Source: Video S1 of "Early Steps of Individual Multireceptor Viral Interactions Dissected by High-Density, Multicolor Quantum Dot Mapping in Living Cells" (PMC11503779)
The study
The authors label membrane proteins of living human immature dendritic cells, grown from blood monocytes of healthy donors, with quantum dots of different colours. They localise single dots in every frame to map where DC-SIGN (a virus receptor), CD44 (a glycosylated transmembrane protein) and galectin-9 go, and study how virus-like particles meet them.

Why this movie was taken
It is the raw CD44 channel of a three-colour example recording; DC-SIGN and galectin-9 are shown in companion movies. CD44 is labelled with biotinylated single-chain antibodies bound to streptavidin-coated QD705, shown in magenta. Labelling is dense (about 30 nM, roughly 100 times that of usual single particle tracking) but meant to keep individual dots resolvable. No virus channel is shown. Live imaging by TIRF, which lights only the zone near the coverslip, with 488 nm excitation, at 30 frames per second for 90 s. Single panel; scale bar 10 µm.

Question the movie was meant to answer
How is labelled CD44 distributed on the cell membrane, and how do the spots behave over time?

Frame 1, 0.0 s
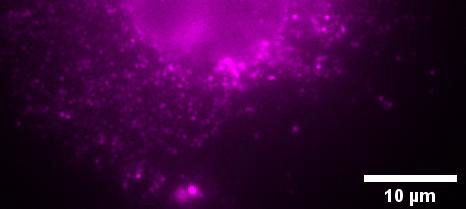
An immature dendritic cell is spread on the coverslip, and its plasma membrane carries CD44, a heavily glycosylated transmembrane protein. From other work, CD44 binds hyaluronan outside the cell and can couple through ezrin-family proteins and ankyrin to the cortical cytoskeleton (PMC12456409). In endothelial cells, quantum-dot-labelled CD44 alternates seconds-long immobilisation with bursts of diffusion (PMC7548125). Its glycans are potential ligands for galectin-9, which can crosslink glycoproteins. The experiment follows CD44 bound by quantum dots to learn which behaviour dominates and where, as a map of the surface a virus-like particle would meet; no virus is visible here.

At the start, CD44 is dispersed as many separate puncta over a broad, thin lamella on one side of the cell body and over a smaller thin flank on the other side of the marginal patches, consistent with single dots or small groups. It is not uniform: brighter, merged patches lie along the margin of the cell body, and another sits at the far end of the lamella. These could be CD44-rich folds or ruffles, dots gathered by crosslinking, or endocytosed label. The smooth glow over the cell body is probably out-of-focus light from its thicker volume, so it does not report CD44 density there. The few spots beyond the lamella may mark thin processes or dots stuck to glass. One frame cannot show mobility.

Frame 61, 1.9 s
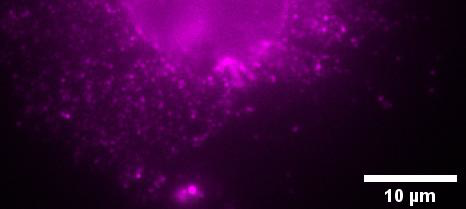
CD44 now shows two behaviours, and they are partly separated by region. Across the main lamella, many labelled molecules probably diffuse in the plane of the membrane: only about 43% of puncta still have a counterpart within about 0.2 µm after half a second and a third after 0.9 s, while the lamella's outline stays put, so movement of the whole cell cannot explain it. Quantum-dot blinking must contribute too, and at this density most spots cannot be followed by eye between the views, so diffusion and confinement need frame-by-frame tracking to separate.

Other CD44 label is held. On the thin flank beyond the marginal patches about two thirds of puncta are still matched after 0.9 s, and near the lamella's far tip about three quarters. The patch at the cell-body margin changes its fine shape but keeps its place, as does the one at the lamella's far end, which argues against chance overlaps of freely moving dots. Cortical anchoring, a membrane fold, crosslinking or endocytosed label all remain possible. The isolated spots beyond the lamella also stay in place while varying in brightness, which fits dots stuck to glass or held on thin adherent processes.

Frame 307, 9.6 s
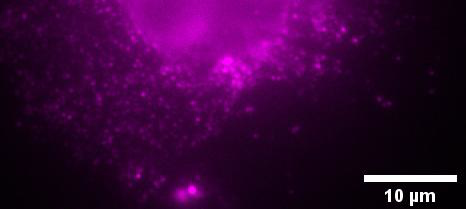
CD44 beside the cell body is being carried by membrane that is probably itself moving. The large patch at the margin keeps its position, but its arched, streaked form gives way to a more compact cluster of puncta. Curved bands form and dissolve in the neighbouring CD44-rich zone over one to a few seconds. Coordinated reshaping of this kind fits small folds or ruffles driven by cortical actin better than a rigidly anchored cluster or a single endosome, although actin is not labelled and moving vesicles could contribute.

The far-end patch behaves differently: its compact round spot stays put and never blinks off. Its signal is clipped by the display, so steadiness cannot be read, but one quantum dot should go dark at times; this is probably many dots together, in an aggregate, a crosslinked cluster or a vesicle.

Across the main lamella, CD44 puncta keep rearranging within an almost unchanged footprint, with no net flow toward or away from the cell body: after about 3 s only a fifth are matched in place. On the thin flank beyond the patches and near the lamella's tip, 60–75% are still matched. Mobility therefore depends on region, with local diffusion plus blinking in the lamella and much more holding elsewhere.

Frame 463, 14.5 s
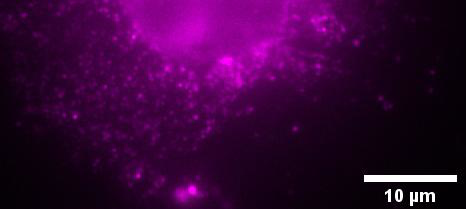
CD44 at the cell-body margin stays concentrated in the same places while the membrane carrying it keeps remodelling on a scale of seconds. In the large patch, the bright core next to the cell body and a limb reaching toward the lamella edge persist throughout, with only the puncta between them rearranging, so something holds this enrichment longer than single dots dwell. The neighbouring band sharpens into a short bar for about two seconds, then becomes dimmer and more diffuse by 14.5 s. Many dots fading together fits a fold flattening or lifting away from the coverslip's illuminated zone better than independent blinking, though dispersal of CD44 is also possible. Faint parallel streaks beside it are probably fine ridges of membrane, seen too briefly to be sure.

Across the lamella, CD44 puncta continue to reshuffle without net flow or new clusters. The far-end aggregate and isolated outer spots remain in place, so the mobile and held populations still coexist.

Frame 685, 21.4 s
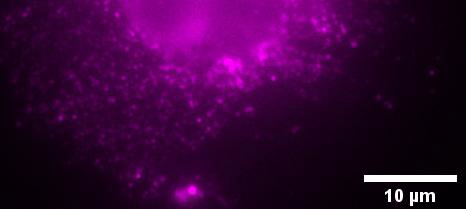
CD44-rich membrane beside the cell body is remodelling reversibly. The band next to the large patch sharpens, blurs by 19.1 s, then gathers again into a compact, curved focus by 21.4 s, in nearly the same place. Recovery within about two seconds makes permanent dispersal of its CD44 unlikely. It fits a fold repeatedly changing shape or height within the illuminated zone, probably driven by cortical actin, though a local cluster loosening and regrouping remains possible. In the large patch, the bright core broadens while the puncta around it rearrange, so the site of enrichment outlasts any one arrangement.

Some CD44 is also held within the lamella: a punctum at its edge near this patch keeps its place throughout, while most others reshuffle without net flow. Tethering to the cortex or substrate could explain this. Beyond the lamella, isolated spots flicker without moving, and one loses about a third of its signal over the last two seconds or so. It never goes fully dark, which fits a small group of dots in which some switch off better than one dot; the far-end aggregate stays bright.

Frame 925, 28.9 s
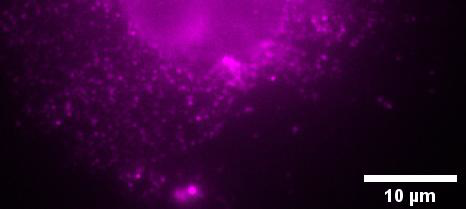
CD44 at the cell-body margin stays enriched while the membrane carrying it keeps changing form. In the large patch, the core beside the cell body never disappears, but a limb arches out on its lamella side around 23 to 25 s. Diagonal streaks then develop on the other side, and by 28.9 s the core is compact with a short, blurred tail. Linked shape changes around a fixed base fit a ruffle or fold, probably driven by actin, better than a rigid cluster. The neighbouring focus loosens by 22.7 s and only partly regathers from 27.7 s, so its recovery is variable in timing and extent, not a regular cycle.

In the lamella, a bright punctum a few micrometres from the patch stays within a fraction of a micrometre throughout, as does one at the lamella's edge despite dimming and returning. Blinking without displacement points to tethered or tightly confined CD44, although internalised label could look similar. Most surrounding puncta still reshuffle without net flow, and the far-end aggregate is unchanged.

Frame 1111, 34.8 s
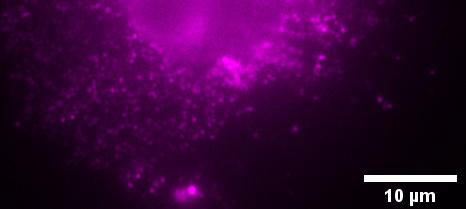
CD44-rich membrane at the cell-body margin goes through another reversible change of shape. The large patch opens from its compact core into a broader, looped cluster between about 30.9 and 32.8 s, then draws together by 33.8 s and ends as a bright core with a streak running toward the lamella edge. The neighbouring focus is diffuse through 32.8 s and regathers in nearly the same place by 34.8 s. Faint parallel streaks return beside it from 32.8 s, which strengthens the case for fine membrane ridges, probably shaped by cortical actin. The two sites need not be coupled.

Holding can end. A bright punctum at the cell's edge, just outside the patches, loses about 70% of its signal between 32 and 34.7 s and blurs at its site. In the lamella, the punctum described earlier as tethered is dim from 32.8 s, with only faint signal within about half a micrometre of its former position. Blinking, loss of some dots from a group, or release into diffusion could each explain these changes, so confinement may be temporary. Other CD44 puncta reshuffle without net flow, and the far-end aggregate stays fixed.

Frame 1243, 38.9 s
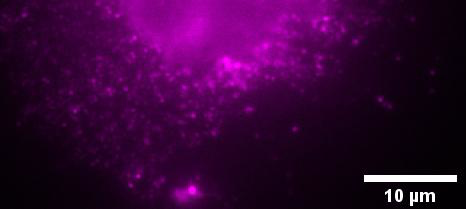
CD44 at the cell-body margin stays enriched while its membrane is reshaped within less than a second. In the large patch, the core next to the cell body persists, but the streak toward the lamella edge gives way by 35.4 s to a limb pointing at the neighbouring zone, with a faint thin arc beyond it. The limb fades, the patch broadens into a mesh of puncta, and a similar limb reappears at 37.5 s before dissolving again. Repeated extension from a fixed base fits a flexible fold or ruffle, probably actin-driven, although CD44 regrouping within the patch could look similar. The neighbouring focus loses its surrounding haze and shrinks to a small spot without leaving its site.

The two edge puncta now differ. The one on the lamella edge holds its position and brightness, consistent with tethering; the one just outside the patches, which had dimmed, recovers only partly near 36.6 s and is weak again by 38.5 s, as if its group has lost dots. An isolated spot beyond the edge dims around 36 to 37 s and recovers in the same place, as expected for blinking of an immobile dot or small group. Lamellar puncta still reshuffle without net flow, and the far-end aggregate is unchanged.

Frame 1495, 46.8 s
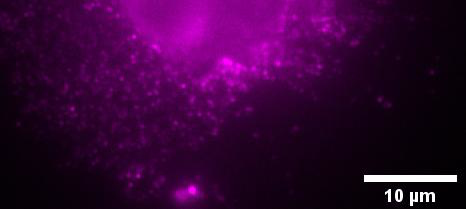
CD44 at the cell-body margin remains concentrated while its membrane continues to reshape, more gently than before. In the large patch, the bright core splits into two peaks, joins a broad arch over the patch by 42.8 s and draws together again by 45.5 s; at 46.8 s puncta still fan out below it. This again fits a flexible, probably actin-driven fold with a fixed base. The neighbouring focus disperses into haze after 40.2 s and has not regathered, so it may have flattened, lifted from the illuminated zone or lost some CD44.

Within the lamella, several labelled sites now stand out as held. A punctum far from the cell body stays within about half a micrometre, another at the lamella's edge fades and returns in place, and a small group near the far-end aggregate persists. Holding is most common outside the main lamella: after about 3 s, roughly 60% of puncta on the thin flank beyond the patches and near the tip are still in place, against a fifth in the lamella. Those regions may be more firmly attached to cortex or substrate, or carry more label stuck in clusters; nothing here separates the two. The far-end aggregate is unchanged.

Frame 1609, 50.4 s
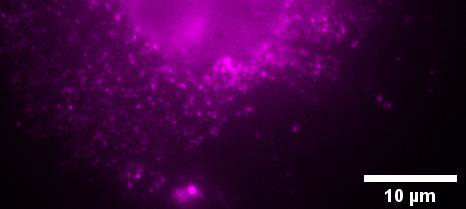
CD44 at the cell-body margin is being redistributed again as its membrane changes shape, slowly at first and then within about a second. In the large patch, the second peak merges with the core by 48.0 s. A curved limb then extends from the core toward the lamella edge at 49.8 s, and by 50.4 s it has opened into a looped cluster of puncta. The core stays in place, so this again fits a flexible, probably actin-driven fold better than a rigid aggregate.

The neighbouring focus still has not regathered. Its CD44 forms a faint loop around 48.0 s, then a broad, diffuse band, with parallel streaks beside it from 49.2 s. The label therefore remains near this site in a looser arrangement, making complete loss of CD44 unlikely.

Held CD44 persists far out in the lamella and at its edge, while most puncta reshuffle without net flow. Beyond the edge, an isolated spot brightens without moving, probably through blinking. The far-end aggregate is unchanged.

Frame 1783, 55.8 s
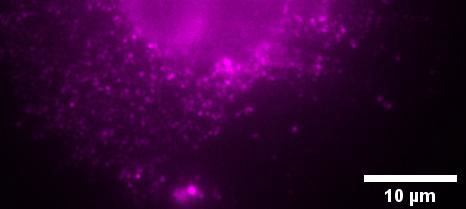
CD44 at the cell-body margin is being rearranged by membrane that keeps folding around fixed sites. In the large patch, the loop of puncta closes by 51.3 s into a diagonal limb running from the core toward the lamella edge. By 53.1 s a limb points at the neighbouring zone instead; it then shortens, leaving a compact core with puncta fanning out below it. A change of direction around a persistent base again fits a flexible, probably actin-driven fold, although regrouping of CD44 within the patch could contribute.

The neighbouring CD44 forms a clear ring about 1–2 µm across at 51.3 s, gathers into a small focus by 53.1 s, then spreads into haze. The site can therefore still concentrate label, but only briefly. The ring could be a curled ruffle or cup seen in section, but no uptake is visible.

Held CD44 persists at the lamella edge and far out in the lamella, an outer spot dims around 52 s and returns in place, and most other puncta reshuffle without net flow.

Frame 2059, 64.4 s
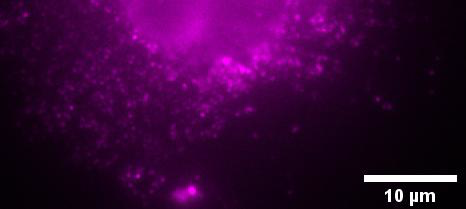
CD44 at the cell-body margin is spreading from one compact core into two linked foci, as the membrane carrying it probably refolds. In the large patch, a short diagonal limb grows from the core by 57.2 s and becomes a second peak by 58.7 s. The limb then bends toward the neighbouring zone, blurs into a broad band around 63.0 s, and by 64.4 s a distinct bar lies about 2 µm from the core. This build-up over several seconds from a persistent base fits a lengthening, probably actin-driven fold, although CD44 regrouping inside the patch could look similar.

The neighbouring CD44 opens into a loose loop by 57.2–58.7 s, narrows into an upright band around 60–61.6 s, then turns hazy again without forming a tight focus. Parallel streaks beside it are clearest near 61.6–63.0 s.

CD44 at the lamella edge and one punctum far out stay held, and an outer pair dims and recovers in place. Other puncta reshuffle without net flow, and the far-end aggregate is unchanged.

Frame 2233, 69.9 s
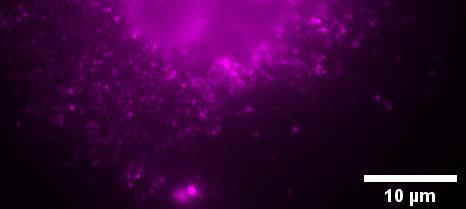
CD44 in the large patch at the cell-body margin is drawn back toward its persistent core after the previous lengthening. At 65.4 s its outer bar merges with a chain of puncta that briefly reaches the neighbouring focus; by 66.3 s this bridge has broken up, and from 67.2 s the label lies in a shorter diagonal limb, with a second peak about 1.5 µm from the core. Extension and shortening around a fixed base again fit a flexible, probably actin-driven fold. The brief bridge could be a shared fold or chance overlap, so it does not establish coupling.

The neighbouring CD44 opens into an arch at 67.2 s, narrows to a slanted band, gathers into a small focus at 69.0 s and is hazy again within a second. A thin streak beside it is visible at 68.1 and 69.9 s, consistent with a fine ridge.

CD44 remains held at the lamella edge, at a punctum a few micrometres from the patch and far out. An outer spot flickers in place, other puncta reshuffle without net flow, and the far-end aggregate is unchanged.

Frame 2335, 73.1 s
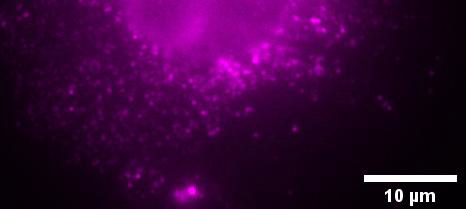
CD44 in the large patch at the cell-body margin is being drawn into a narrow line, probably as its membrane sharpens into a ridge or fold. The diagonal limb, already about 2.6 µm long at 70.4 s, thins and straightens and by 72.0 s forms a streak about 3 µm long and under 1 µm wide, running from the persistent core toward the lamella edge. It holds for about a second, then broadens into looser puncta by 73.1 s while keeping the same general direction. So many dots aligning and then spreading together is hard to explain by blinking or independent diffusion, and fits an actin-driven fold seen edge-on, though actin remains unlabelled.

The neighbouring CD44 condenses from haze into two short parallel bands by 70.4 s, then into a compact focus with a smaller spot beside it by 72.0 s. The focus is still bright at 73.1 s, outlasting the brief one at 69.0 s. The fine streaks beside it are clear at 70.4–71.0 s and then weaken.

CD44 at the lamella edge and the far-end aggregate stay held, one of the outer pair dims and returns in place, and other puncta in the main lamella reshuffle without net flow.

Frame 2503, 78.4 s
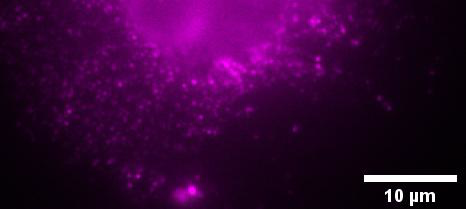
CD44 in the large patch at the cell-body margin is drawn into a line again, then spreads and partly realigns, so the membrane beneath it probably returns to similar folded shapes. By 74.0 s a diagonal streak almost 3 µm long runs from the core toward the lamella edge, close to where the 72.0 s streak lay. The label keeps this axis until about 75.4 s, while its outer end hooks toward the neighbouring zone. It then shortens into a core with a bright second peak about 2 µm away near 76.9 s, spreads by 77.5 s, and by 78.4 s a limb extends again, bending toward the lamella edge. Recurrence along a similar path suggests that local membrane or cortical structure guides the fold, though actin is not labelled.

The neighbouring focus fades within about two seconds and regathers at 75.8 s, then sharply but for under half a second near 77.0 s, before turning hazy.

On the thin flank, a punctum less than 1 µm from a lastingly held one doubles in brightness by 77.6 s, consistent with CD44 newly arrested there or dots switching on. The lamella-edge punctum stays held, the outer pair flickers, lamellar puncta reshuffle without net flow, and the far-end aggregate is unchanged.

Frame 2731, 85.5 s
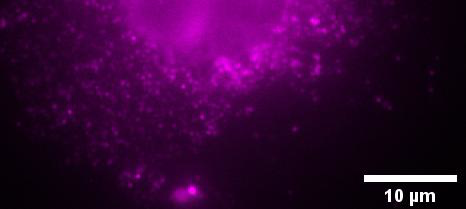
CD44 in the large patch at the cell-body margin keeps one general direction for several seconds, although its detailed form does not settle. The bent limb shortens by 79.5 s and thickens into a bar by 80.5 s. At 82.3 s the outer end curls into a hook on the side facing the neighbouring zone. The hook straightens within about a second, and by 84.2 s the label forms a narrow line 2–3 µm long from the core toward the lamella edge. By 85.5 s it has loosened into a core with separate puncta. The repeated orientation strengthens the case for a guided, probably actin-driven fold, and the hook suggests that its free end bends while its base stays fixed, though actin remains unseen. The neighbouring CD44 forms a slanted band around 82 s and a small focus near 83.1–83.7 s before broadening again.

In the lamella, a punctum about 6 µm from the core stays within roughly 0.2 µm, as does the edge punctum, which fits tethered or tightly confined CD44. On the thin flank, the recently brightened punctum dims again from about 80 s without leaving its site. A short row of puncta beside the patch breaks up by 83.1 s, while most others in the lamella reshuffle without net flow. The far-end aggregate is unchanged.

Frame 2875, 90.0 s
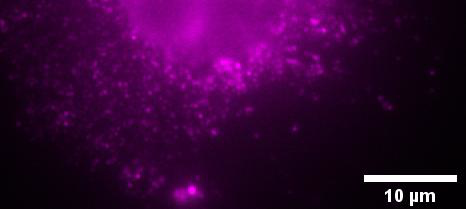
CD44 at the cell-body margin ends the recording still concentrated at the same sites, although the membrane carrying it has probably kept refolding. In the large patch, the core gathers tightly by 87.7 s, puncta beyond it form a brief cross at 88.5 s, and by 90.0 s the core is broad again, with a second small peak beside it and a limb toward the lamella edge. The neighbouring focus loosens into haze by 89.2 s, while short parallel streaks beside it return, consistent with fine ridges.

In the lamella, a punctum near the edge nearly doubles in brightness by 88.4 s at a site that already carried label at 85.5 s, so dots switching on or joining explain it better than a newly arrested molecule. The established edge punctum and far-end aggregate also stay put.

Over 90 s, labelled CD44 thus combines a reshuffling majority in the main lamella, mostly held puncta on the thin flank and at the lamella tip, and lasting marginal enrichment, without visible net flow. Whether the cortical cytoskeleton, crosslinking, internalised label or dots on glass underlies the held sites cannot be settled here; separating diffusion from blinking still requires tracking.

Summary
The plasma membrane of this spread dendritic cell carries CD44 in several states, and they differ by region. Across the main lamella, most labelled CD44 reshuffles within seconds: about half of the puncta still have a counterpart in place after half a second, 17% after 5 s and 9% after 30 s, close to the 7–8% expected by chance. Lateral diffusion plus quantum-dot blinking probably causes this; the footprint barely changes and no net flow appears. On the thin flank beyond the marginal patches and near the lamella's tip, about 60% are still in place after 5 s and half after 30 s, so CD44 there is largely held. At the cell-body margin, CD44 stays enriched at two neighbouring sites whose shapes change continually. The larger patch opens into loops (30.9–32.8 s, 50.4 s), lengthens into two foci (64.4 s), narrows into lines (72.0, 74.0, 84.2 s) and hooks (82.3 s) around a persistent core. The other repeatedly gathers and loosens (19.1–21.4 s, 51.3–53.1 s, 77.0 s). Membrane folds, probably driven by cortical actin, would explain this best. A compact aggregate at the lamella's far end stays fixed. From other work, CD44 in endothelial cells is immobilised for seconds at a time by a spectrin-dependent cytoskeletal link (PMC7548125); no such link is visible here.

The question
Partly answered. Distribution is clear: labelled CD44 covers the lamella and flank as dispersed puncta, with lasting enrichment at the cell-body margin and the far-end aggregate, as the 0.0, 46.8 and 90.0 s frames show. Behaviour is clear in outline: a reshuffling lamella with scattered held puncta, a mostly held flank and tip, and reshaping marginal patches (21.4, 69.9, 90.0 s). Not every spot can be read as CD44 alone. The far-end aggregate, the best-held lamella-edge punctum and several isolated spots beyond the lamella also appear in both companion channels of the same cell, as expected for mixed-colour aggregates, glass-bound dots or spectral overlap, though co-clustered proteins are possible. Diffusion rates and confinement need frame-by-frame tracking, because blinking and density break most trajectories. Glow hides CD44 over the cell body, display clipping hides brightness changes in the aggregate, and unlabelled CD44 is invisible.

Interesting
First, CD44 enrichment at the marginal patch outlasts every shape it takes, and its diagonal line recurs along a similar path (72.0, 74.0, 84.2 s). A cortical or adhesive structure may guide a membrane fold there. Confidence is high for persistence and moderate for a fold, since dots regrouping on a fixed ridge could look similar. Imaging actin and a membrane dye together, then inhibiting Arp2/3, would test this.

Second, labelled CD44 is much more persistent in place on the thin flank and lamella tip than in the main lamella, and both companion labels show the same contrast. A general barrier or attachment in those regions would explain this better than a CD44-specific tether. Confidence is high for the contrast and low for its cause. Tracking after ezrin or spectrin disruption or lactose competition, plus a surface acid strip, would separate cytoskeletal holding, galectin crosslinking and internalised label.

Third, the far-end aggregate stays fixed in all three channels. It could be an adhesion-linked cluster, a vesicle or dots aggregated on glass; confidence in its nature is low. Adhesion and endosome markers, a cell-free dot control and single-colour labelling would help distinguish them.

